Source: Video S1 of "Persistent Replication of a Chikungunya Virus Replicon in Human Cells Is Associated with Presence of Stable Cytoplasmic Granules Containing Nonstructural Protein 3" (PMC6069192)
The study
The authors made a human liver carcinoma line (HuH-7) carrying a noncytotoxic chikungunya replicon, a self-copying viral RNA that makes no infectious virus. It encodes SNAP-tagged nsP3 and the green protein ZsGreen. They use light microscopy to examine where nsP3 is, how it moves and how it turns over.

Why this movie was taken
It is the long live recording of a pulse-chase experiment. Cells were labelled with the dye BG-647-SiR, which binds SNAP-nsP3 irreversibly, then washed and filmed in dye-free medium, so nsP3 made after labelling should not carry dye. Green: ZsGreen, an indirect readout of viral subgenomic RNA, which marks the cytoplasm. Orange: labelled SNAP-nsP3. The two-colour time-lapse is followed by a time-lapse of SNAP-nsP3 alone in gray, with green hidden. Widefield, 60x, deconvolved z-stacks of the same position every 30 min for 16 h, at 37°C. The frame axes are in µm, with grid lines every 50 µm.

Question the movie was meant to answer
What happens over hours to the nsP3 that was labelled at the start?

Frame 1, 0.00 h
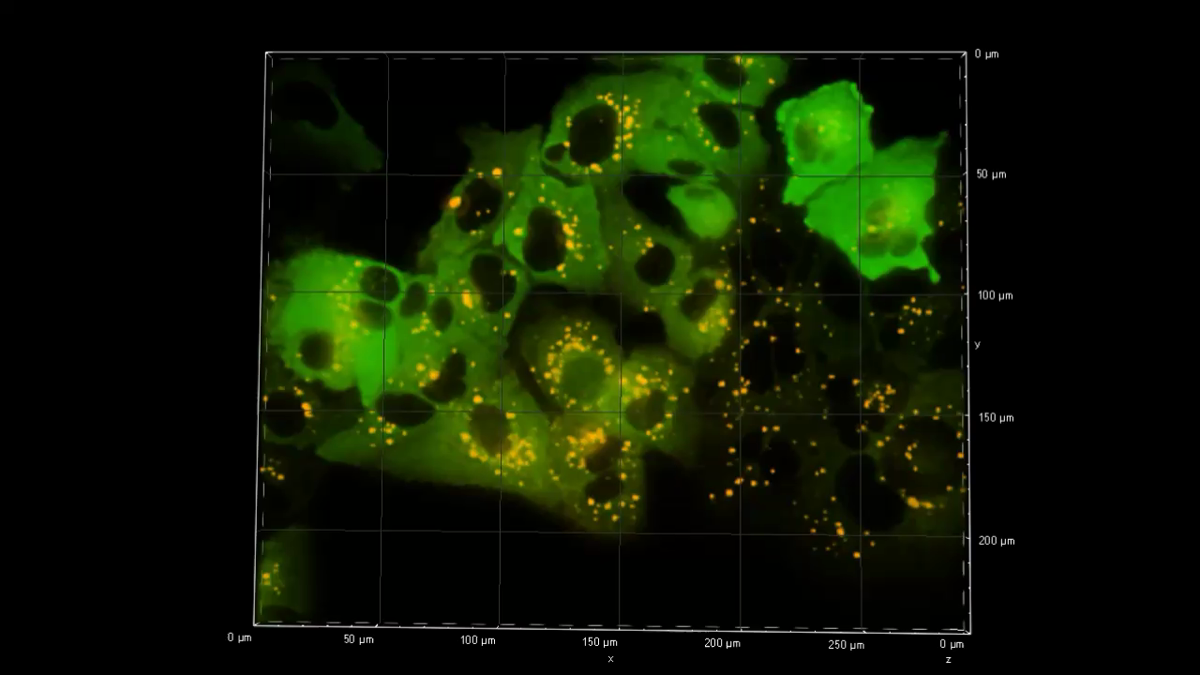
These human liver carcinoma cells carry a chikungunya RNA that copies itself without making virus. Its genomic RNA is translated into the nonstructural polyprotein that yields nsP1 to nsP4, the replicase, while a shorter subgenomic RNA yields ZsGreen. From other work, nsP3 is found both in membrane-bound replication complexes and in cytoplasmic granules, where its C-terminal tail recruits host proteins such as G3BP. The dye is covalently attached to SNAP-nsP3, so the chase follows one cohort of molecules while unlabelled nsP3 is made alongside it. The cohort could be degraded, disperse, move between structures or stay in long-lived assemblies.

At the start, labelled nsP3 is concentrated in discrete cytoplasmic granules, mostly about a micrometre or two across, with only a weak haze between them that may be diffuse nsP3, leftover dye or blur. Many cells gather them beside or around the nucleus; others hold them scattered. Nuclei are largely free of granules and mostly exclude ZsGreen.

Replicon output differs widely between neighbours. Several cells with almost no ZsGreen hold many small granules, so they do carry replicon and make nsP3. The cells brightest in ZsGreen show granules only faintly, but their strong ZsGreen can mask them, so this view cannot say whether granule load follows subgenomic expression. ZsGreen is probably long-lived, so it reports accumulated rather than current expression. One frame cannot show whether granules are replicating RNA or storing nsP3.

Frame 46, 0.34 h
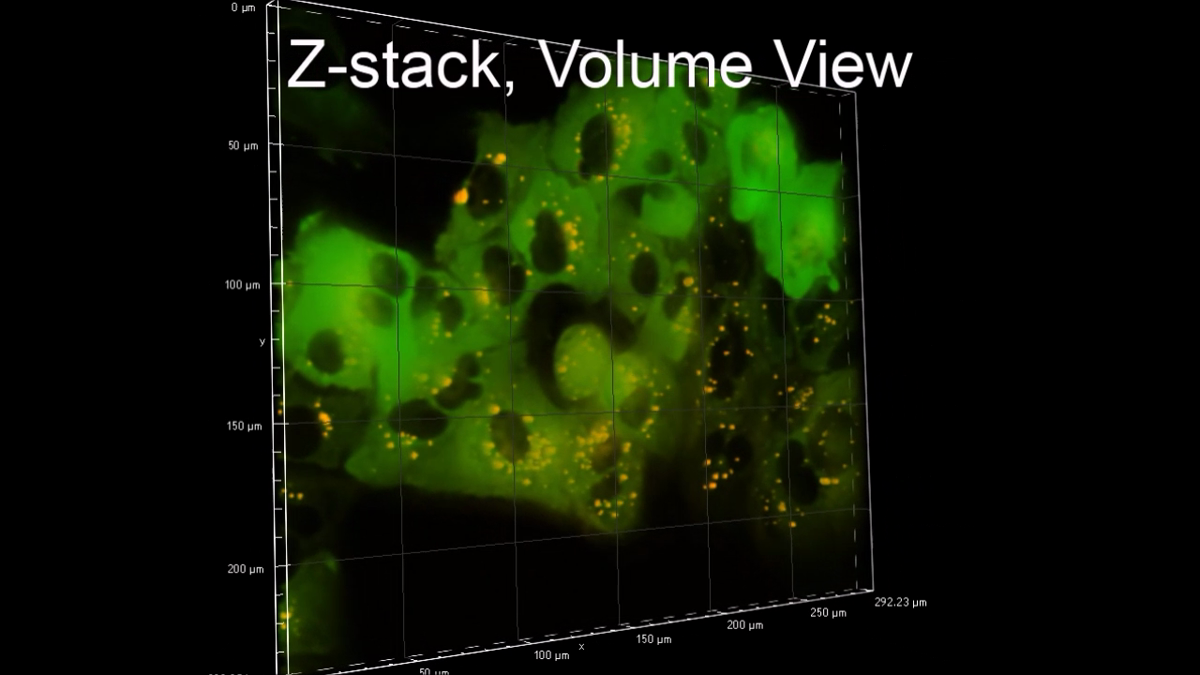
The labelled cohort already thins in what is probably the first 30 min acquisition, most in the low-ZsGreen cells, which lose about a third of their distinct granules, against about a fifth in the ZsGreen-positive cells at the colony centre. Diffuse label does not generally rise. This may be fast early turnover of the smallest granules, though settling focus or bleaching could add to it. The later tilt is the same stack being turned, not cell movement.

The clearest change is in the cell that wore a ring of granules around its nucleus. It draws into a compact ball, leaving a wide gap where its cytoplasm had spread, and its nuclear outline is lost in ZsGreen. It is probably rounding for mitosis, with nuclear breakdown letting ZsGreen in, but detachment or death is possible until daughters appear. Its granules become fewer and smaller, and hazy label now covers the space the nucleus had kept clear, through release of some nsP3 or because the cell is thicker. The two brightest cells smooth their ruffled edges, and a small neighbour spreads out.

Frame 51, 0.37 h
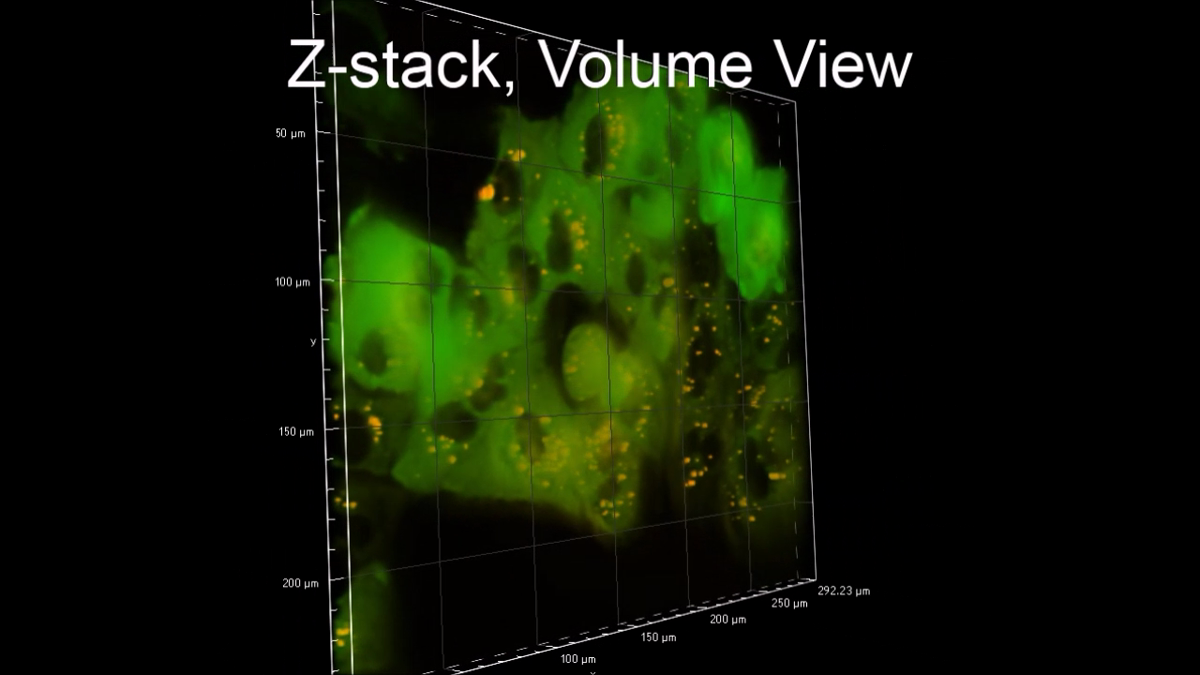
The cells and their labelled nsP3 show no visible change over this interval. The same stack is simply being turned further, so the apparent narrowing of cells and shifting of granules says nothing about motility or turnover. Granule-rich cells keep their recognisable clusters, including those with very little ZsGreen, and the cell that drew into a ball remains compact beside its gap, with no daughters yet to confirm mitosis.

The oblique view does add some spatial information. Nuclei become partly veiled as the line of sight crosses neighbouring cytoplasm, which fits ZsGreen-excluding nuclei embedded in a cytoplasm of appreciable thickness. The nsP3 granules still appear as separate bodies within that cytoplasm, although depth is too poorly resolved here to tell which membranes or organelles they might contact. Fainter granules in this view should not be read as nsP3 loss; the fate of the labelled cohort still has to come from later time points.

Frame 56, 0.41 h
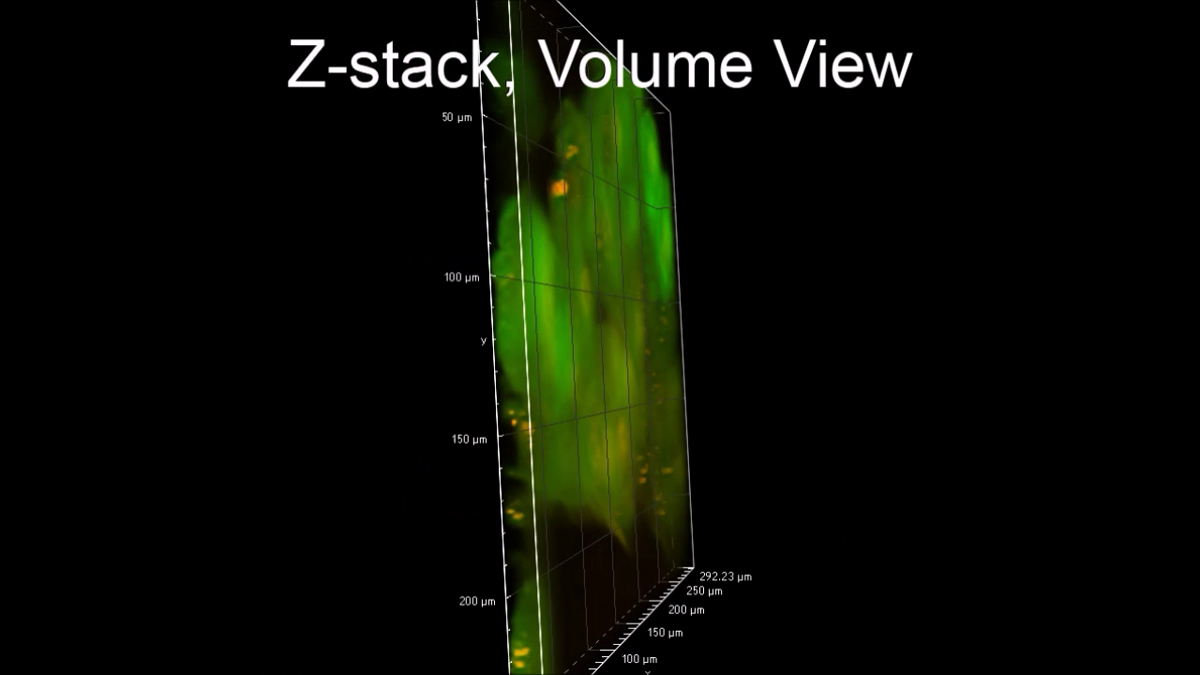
The cells and their labelled nsP3 do not visibly change here: the same stack is turned until the cell sheet is seen nearly edge-on, so no chase time can be inferred from this interval. Granules disappear from view across the middle of the sheet because they now lie behind the overlapping, ZsGreen-filled cytoplasm of many cells. This loss appears as the angle steepens and is not nsP3 turnover.

Labelled nsP3 can still be picked out where little cytoplasm overlaps it: in granules of the low-ZsGreen cells at the edges of the sheet, and in the large body at the colony margin. That body is far bigger than an ordinary granule. It may be a packed cluster or aggregate of nsP3, or label held in debris on the cell, and this view cannot separate these. The rounded cell is no longer distinguishable, so its suspected mitosis remains untested.

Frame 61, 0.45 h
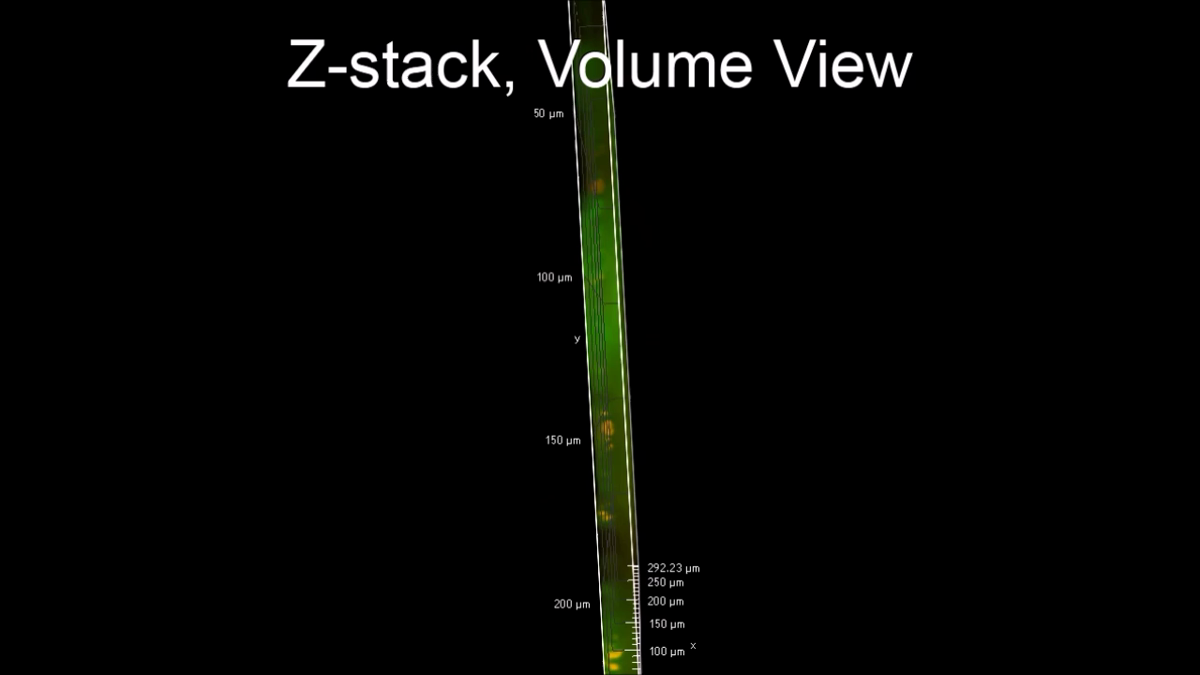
The cells and their labelled nsP3 show no visible change; the same stack has now been turned fully edge-on, so this interval adds no chase time. What it shows is how shallow the imaged layer is: roughly 10 µm deep, against a field hundreds of micrometres wide, as expected for spread, adherent HuH-7 cells. ZsGreen fills nearly all of that depth, but widefield blur along this axis and the limits of the stack prevent a reading of true cell height.

The labelled nsP3 still visible, in the low-ZsGreen cells and the large body at the colony margin, lies mainly within the layer rather than in a sheet along one face. That fits granules suspended in the cytoplasm and gives no sign of nsP3 lining the plasma membrane, though the blur leaves membrane contact open. Most other granules are hidden behind overlapping cells, not lost.

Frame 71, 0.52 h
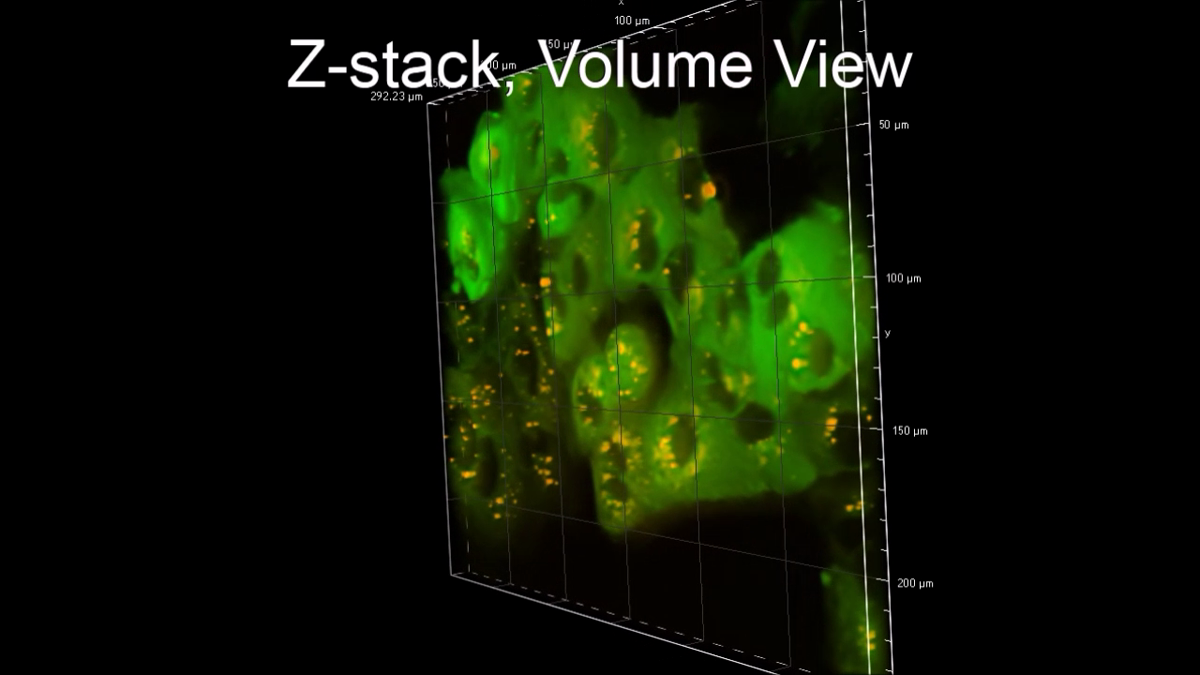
The cells and their labelled nsP3 show no visible biological change: the same stack is being turned on past edge-on, so that it is now seen from its other face, and this is still one early moment of the chase. Granules hidden in the edge-on view reappear beside nuclei and across the low-ZsGreen cells, confirming that overlapping cytoplasm had hidden them.

The rounded cell is recognisable again, compact beside its gap. From this side many distinct granules stand out across its body, with no clear ZsGreen-excluding nucleus, so at least part of its nsP3 is still assembled while the cell is round. Granules scattered through a cell with no nuclear boundary fit mitotic rounding, and would mean that these assemblies need not dissolve when the cell rounds. Granules lying above or below an intact nucleus could look similar, however, and no daughters are visible. Whether the labelled nsP3 is retained, exchanged or degraded still needs later time points.

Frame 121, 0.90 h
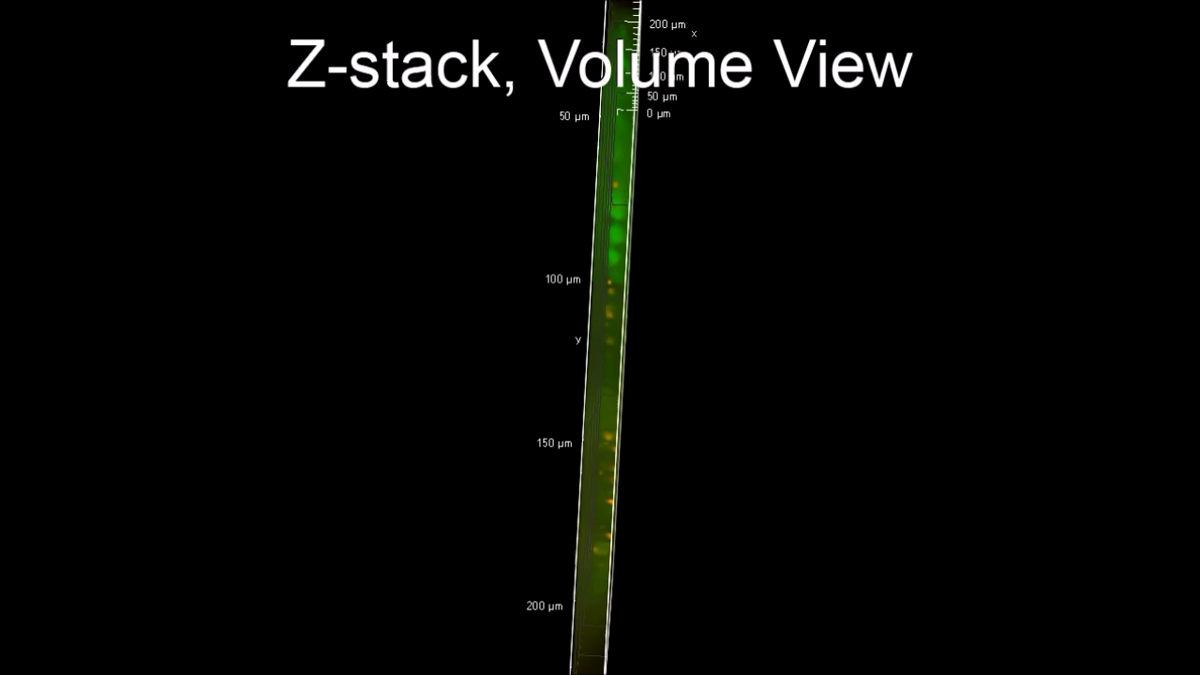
The cells and their labelled nsP3 show no visible biological change. The same early stack is turned through a face-on view of its other side to the opposite edge, so no chase time can be read from this interval, and the granules that vanish are hidden, not degraded.

Seen from that side, nsP3 granules stand out clearly in cells where strong ZsGreen had veiled them. The brightest cell shows several ZsGreen-excluding nuclei with granules gathered beside and between them, and the other ZsGreen-bright cells also carry distinct perinuclear granules. High expressers therefore do hold granules, and many of these probably lie toward this face of the cell, in front of the ZsGreen rather than behind it. Several cells here have more than one nucleus or a lobed one. The rounded cell keeps granules across its body, with no clear nucleus and no daughters, so mitosis stays unproven.

Seen edge-on, bright ZsGreen lobes and nsP3 granules share a band narrower than the full stack. They belong to the cytoplasm nearest the viewer, at the border of the field, so this fits granules within thin cytoplasm there but does not give the depth of the whole sheet.

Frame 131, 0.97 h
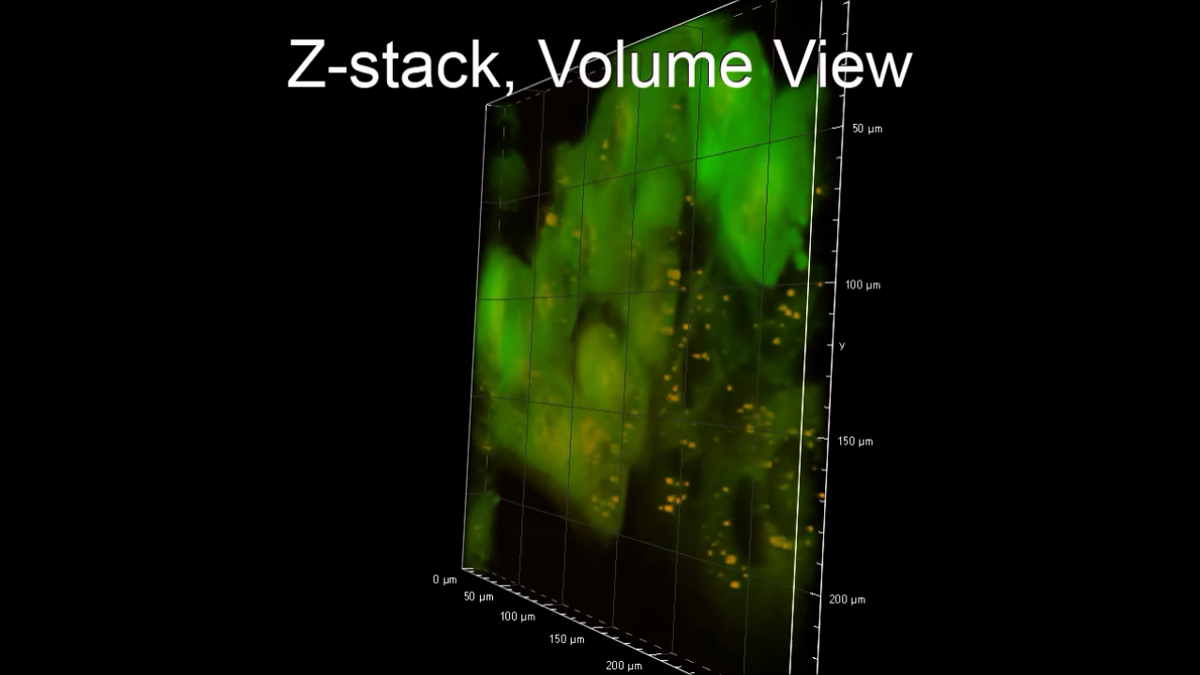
The cells and their labelled nsP3 show no visible biological change: the same early stack is turned from its edge back toward face-on, so the chase has not advanced. Granules return in their familiar places, most clearly in the low-ZsGreen cells, where they remain separate bodies scattered through thin cytoplasm. The rounded cell is still a single compact body beside its gap, so division remains untested.

The turn lets the edge-on view be read against whole cells. The granules and ZsGreen lobes picked out edge-on line up with cytoplasm at the near border of the field, including the knobbly margin by the brightest cells, so the narrow band came from those few cells alone. The lobes are probably ruffles or blebs, and one time point cannot show whether they are active. What becomes of the labelled nsP3 still depends on later time points.

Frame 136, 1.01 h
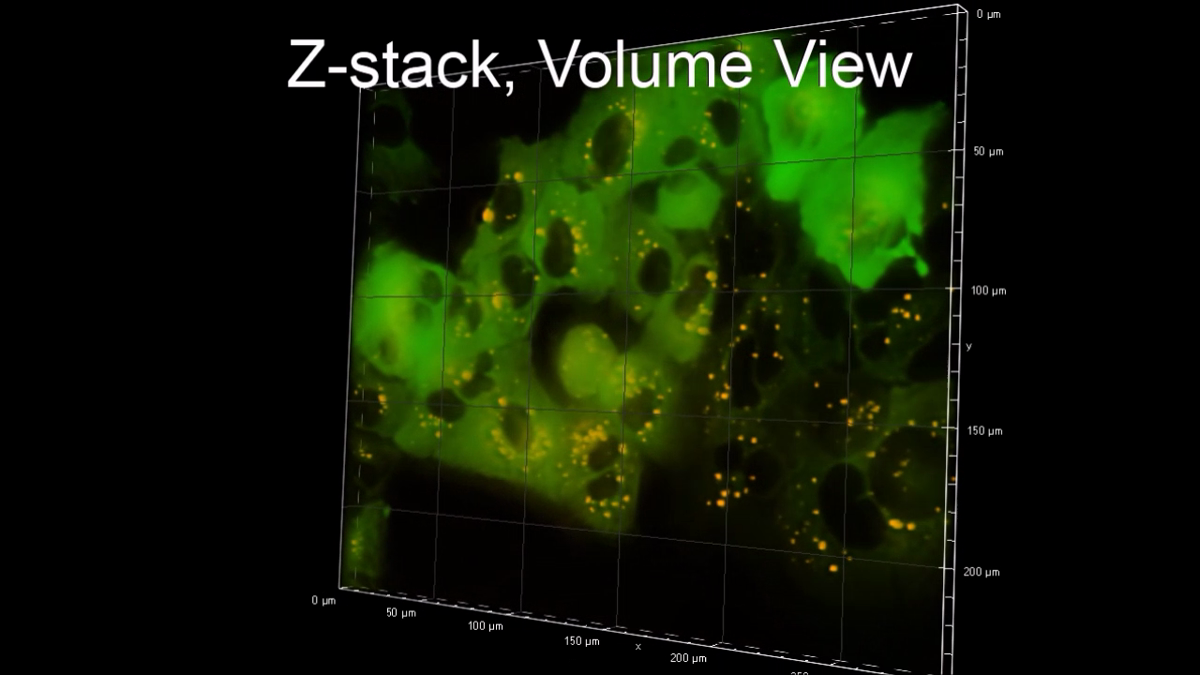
The cells and their labelled nsP3 show no visible biological change: the same early stack is being turned back toward face-on, so the chase has not advanced. ZsGreen-excluding nuclei re-emerge, and with them two arrangements of granules. Many moderately ZsGreen-positive cells pack small granules beside the nucleus, whereas low-ZsGreen cells hold more isolated ones across thin cytoplasm. Clustering could reflect transport toward the cell centre or simply more cytoplasmic depth there; a single time point cannot separate these.

The rounded cell remains one body beside its gap. From this oblique angle its interior shows mostly hazy label with some small granules, while many distinct ones lie along its border with a neighbour, near what looks like that neighbour's nucleus. The granules seen across its body from the other side are largely veiled here by its own thick, ZsGreen-filled cytoplasm. The haze could be dispersed nsP3 or out-of-focus granules, and this view cannot separate them.

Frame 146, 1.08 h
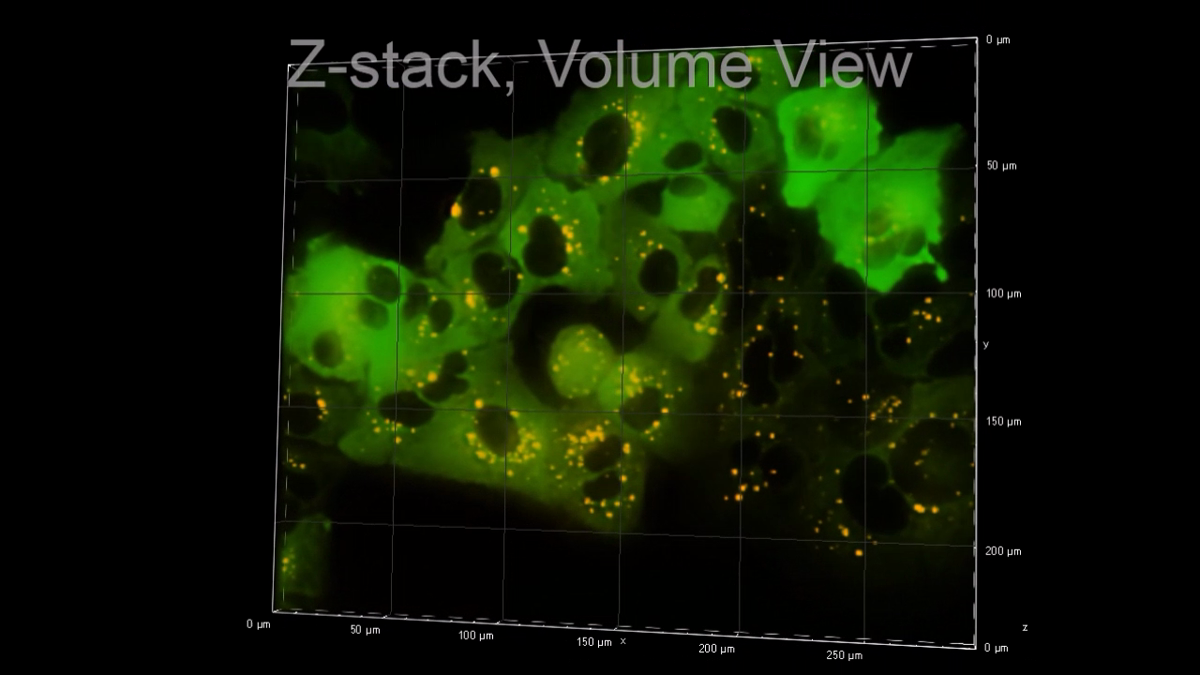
The cells and their labelled nsP3 show no visible biological change: the same early stack turns almost face-on, so the chase has not advanced.

The less oblique view resolves the rounded cell. Many small, distinct granules lie across its body, separate from the neighbour's cluster, over a hazy background of label. At least part of its nsP3 therefore stays assembled while the cell is round. Its ZsGreen still shows no clear nuclear gap, which fits mitosis with the nuclear envelope open, but there are no daughters yet.

Nearby, the large ZsGreen-bright cell or cell pair shows three ZsGreen-poor nuclei and only a few faint granules, while the cell below it packs dozens around its nucleus. The difference is mostly masking: the same bright cell showed clear granules when the stack was seen from its other face, so granule loads cannot be compared between cells from this view alone.

